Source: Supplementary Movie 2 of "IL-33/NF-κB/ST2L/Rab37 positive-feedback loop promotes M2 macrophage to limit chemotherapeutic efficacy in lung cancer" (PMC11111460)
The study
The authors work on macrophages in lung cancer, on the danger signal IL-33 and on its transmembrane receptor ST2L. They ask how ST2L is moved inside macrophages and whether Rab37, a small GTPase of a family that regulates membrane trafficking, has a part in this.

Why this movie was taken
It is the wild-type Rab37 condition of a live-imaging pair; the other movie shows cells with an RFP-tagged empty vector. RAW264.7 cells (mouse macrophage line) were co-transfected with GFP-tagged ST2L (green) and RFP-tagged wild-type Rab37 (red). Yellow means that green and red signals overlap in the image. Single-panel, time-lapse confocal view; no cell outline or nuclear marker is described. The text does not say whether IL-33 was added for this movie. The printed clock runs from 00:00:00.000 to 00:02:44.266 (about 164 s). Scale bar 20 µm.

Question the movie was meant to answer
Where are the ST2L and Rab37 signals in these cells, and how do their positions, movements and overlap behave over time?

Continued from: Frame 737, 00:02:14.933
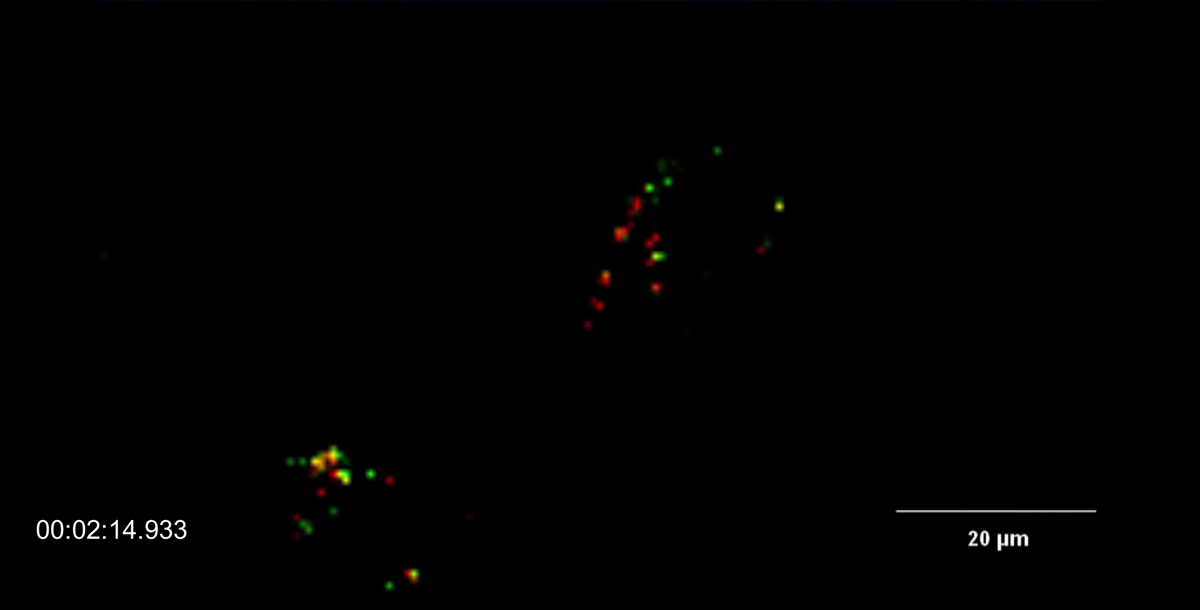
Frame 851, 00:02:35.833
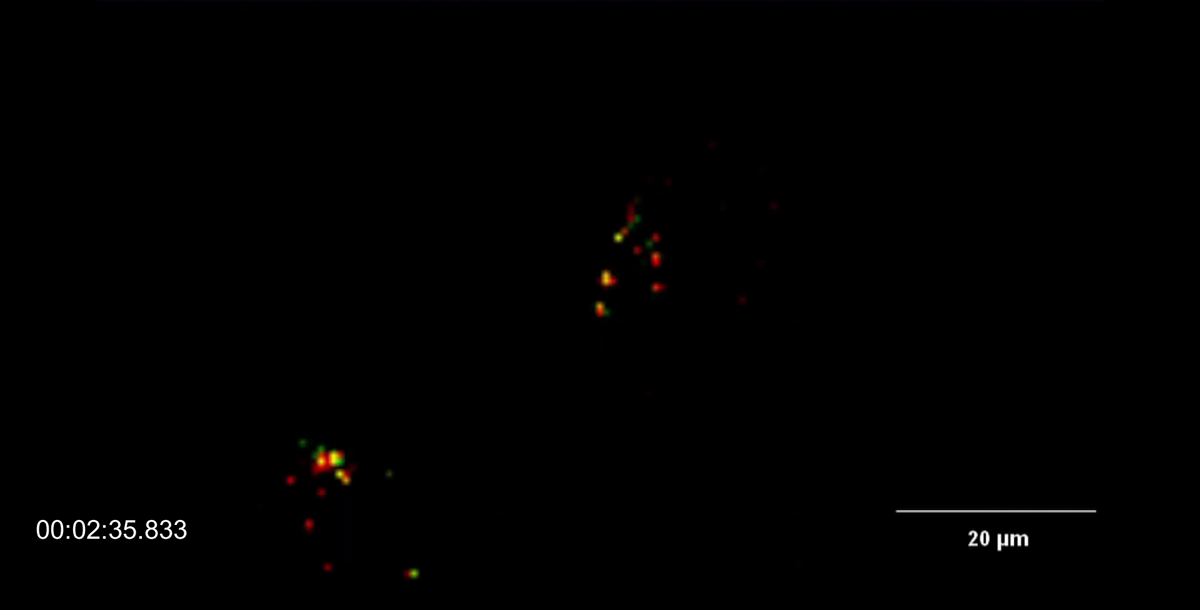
The first site in the file beyond the upper cell's outermost punctum now joins it as a candidate shared ST2L–Rab37 compartment. It is mostly Rab37 to 142 s and at 144 s, with both proteins at 143 s, and then carries both in every image from 146 to 156 s, while ST2L becomes sparse or faint in much of the same cell by 155 s. After its earlier brief ST2L signals, this is the first lasting pairing there. ST2L may have arrived by fusion at a Rab37-bearing vesicle, or an adjoining vesicle may have settled into focus. The outermost punctum is mostly Rab37 at 138 s but double-positive again afterward. The farthest site comes and goes, with ST2L at 139 and 146 s and Rab37 at 150 s, so its absences do not mark departures.

About 11 µm beyond the far arc, a double-positive spot appears at 145 s and lies roughly 1.5 µm farther out by 152 s, but shows only Rab37 between, so slow co-drift is only suggestive.

The lower cell's cluster keeps its overlap. Its nearer punctum, lost for long stretches, is double-positive near its old site at 136–137 and 142–144 s, favouring loss of focus over departure.

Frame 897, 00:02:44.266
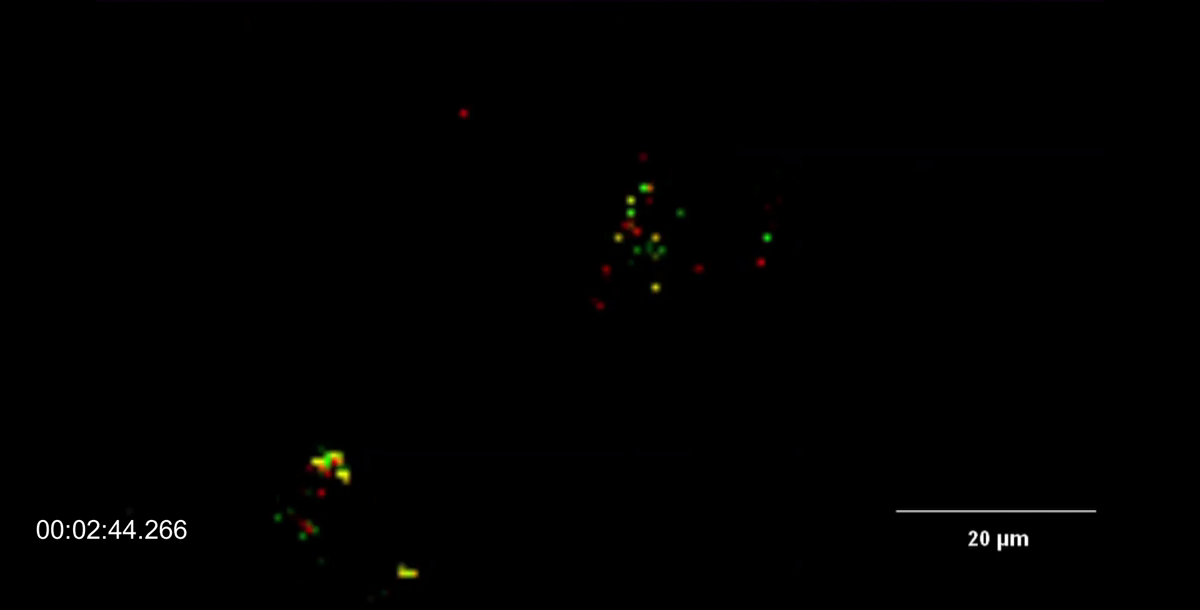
The upper cell's two best candidate shared compartments keep ST2L with Rab37 for part of this interval, but neither pairing lasts to the end. Both sites are double-positive through 160 s. The outermost punctum is mostly Rab37 by 161 s, and the first site beyond it follows by 164 s; both are dim by then, so they may be leaving focus rather than selectively losing ST2L. About 2 µm farther out, a faint Rab37 site shows ST2L at 163 s and is gone at 164 s. That order could suggest outward transfer of ST2L, but no carrier bridges the sites.

The lower cell's cluster and its small satellite stay double-positive to the end, the most durable association seen, although the cluster's detectable area has shrunk from about 13 to 8 µm² since the start as both signals fell by nearly half. Bleaching or focus loss could cause that without any receptor leaving. Its outlying punctum appears mostly ST2L at 161 s, Rab37 at 163 s, then elongated and double-positive at 164 s, consistent with adjoining vesicles.

Overall, the movie supports partial, mostly stationary ST2L–Rab37 association, with slow joint displacement at a few peripheral puncta. It shows neither fast directed co-transport nor surface delivery, and cannot by itself establish that Rab37 drives ST2L trafficking.

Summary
Macrophages move ST2L to and from their surface in vesicles, and Rab GTPases help decide where such carriers go; in RAW264.7 cells Rab37 is known to carry IL-6 in secretory vesicles (PMC8171097). Here most ST2L and Rab37 sits in puncta, probably endosomes, Golgi-derived or storage vesicles, that stay near fixed sites for all 164 s. The lower cell keeps a compact, overlap-rich cluster throughout, although its detectable area shrinks from about 13 to 8 µm² as both signals fall by nearly half, perhaps through bleaching or focus loss. Its outlying punctum also persists, with a changing balance. The upper cell's puncta follow a partial ring, probably around the nucleus or beneath the cell edge. A few peripheral puncta move slowly: the outermost punctum creeps about 1.6 µm outward between 75 and 145 s with both signals together, and a spot below the cell glides about 2.5 µm from 93 to 130 s, repeatedly showing both. A Rab37 site beyond the outermost punctum appears at 100 s and carries ST2L in every image from 146 to 163 s.

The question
The movie answers this partly. It locates both proteins in intracellular puncta with partial overlap, most durable in the lower cell's cluster. About 69% of ST2L-positive area in the lower cell and 46% in the upper also shows Rab37. Comparing ST2L with Rab37 one image later (1.4 s) lowers this only to 64% and 39%, so most overlap reflects shared fixed sites rather than paired moving carriers. The two slow joint displacements, 0.02–0.07 µm/s, favour some shared compartments, but adjoining vesicles could drift together. No fast run or surface delivery is visible. In the empty-vector movie, one dimmer cell also has RFP puncta at ST2L sites, with about 25% overlap and the same small drop. Cell number, brightness and scale differ, so the pair does not show that Rab37 changes ST2L movement.

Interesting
1. Pairing flickers at stationary sites. Repeated fusion and budding or Rab37 cycling could do this, but in most fixed upper-cell puncta the fluctuations carry little over from one image to the next, so weak signal is simpler. Fast volumetric super-resolution imaging, plus GTP-locked and GDP-locked Rab37, would test it.

2. The lower cell holds a compact double-positive cluster while the upper cell's puncta are dispersed. The cluster's persistence is clear; its identity is a guess. It could be Golgi or recycling membrane, and the cells may differ in expression, activation or focal level. Golgi, Rab11 and LAMP1 markers across many cells would tell.

3. Puncta recur outside the main groups, 10–12 µm beyond the far arc at 20–29, 56–75 and 142–151 s, and on the slow path below the upper cell. They are too clustered for random noise and probably lie in thin processes or a neighbouring cell. Confidence is moderate. A membrane dye and z-stacks would show this; a pH-sensitive tag on ST2L's extracellular side would report surface delivery.

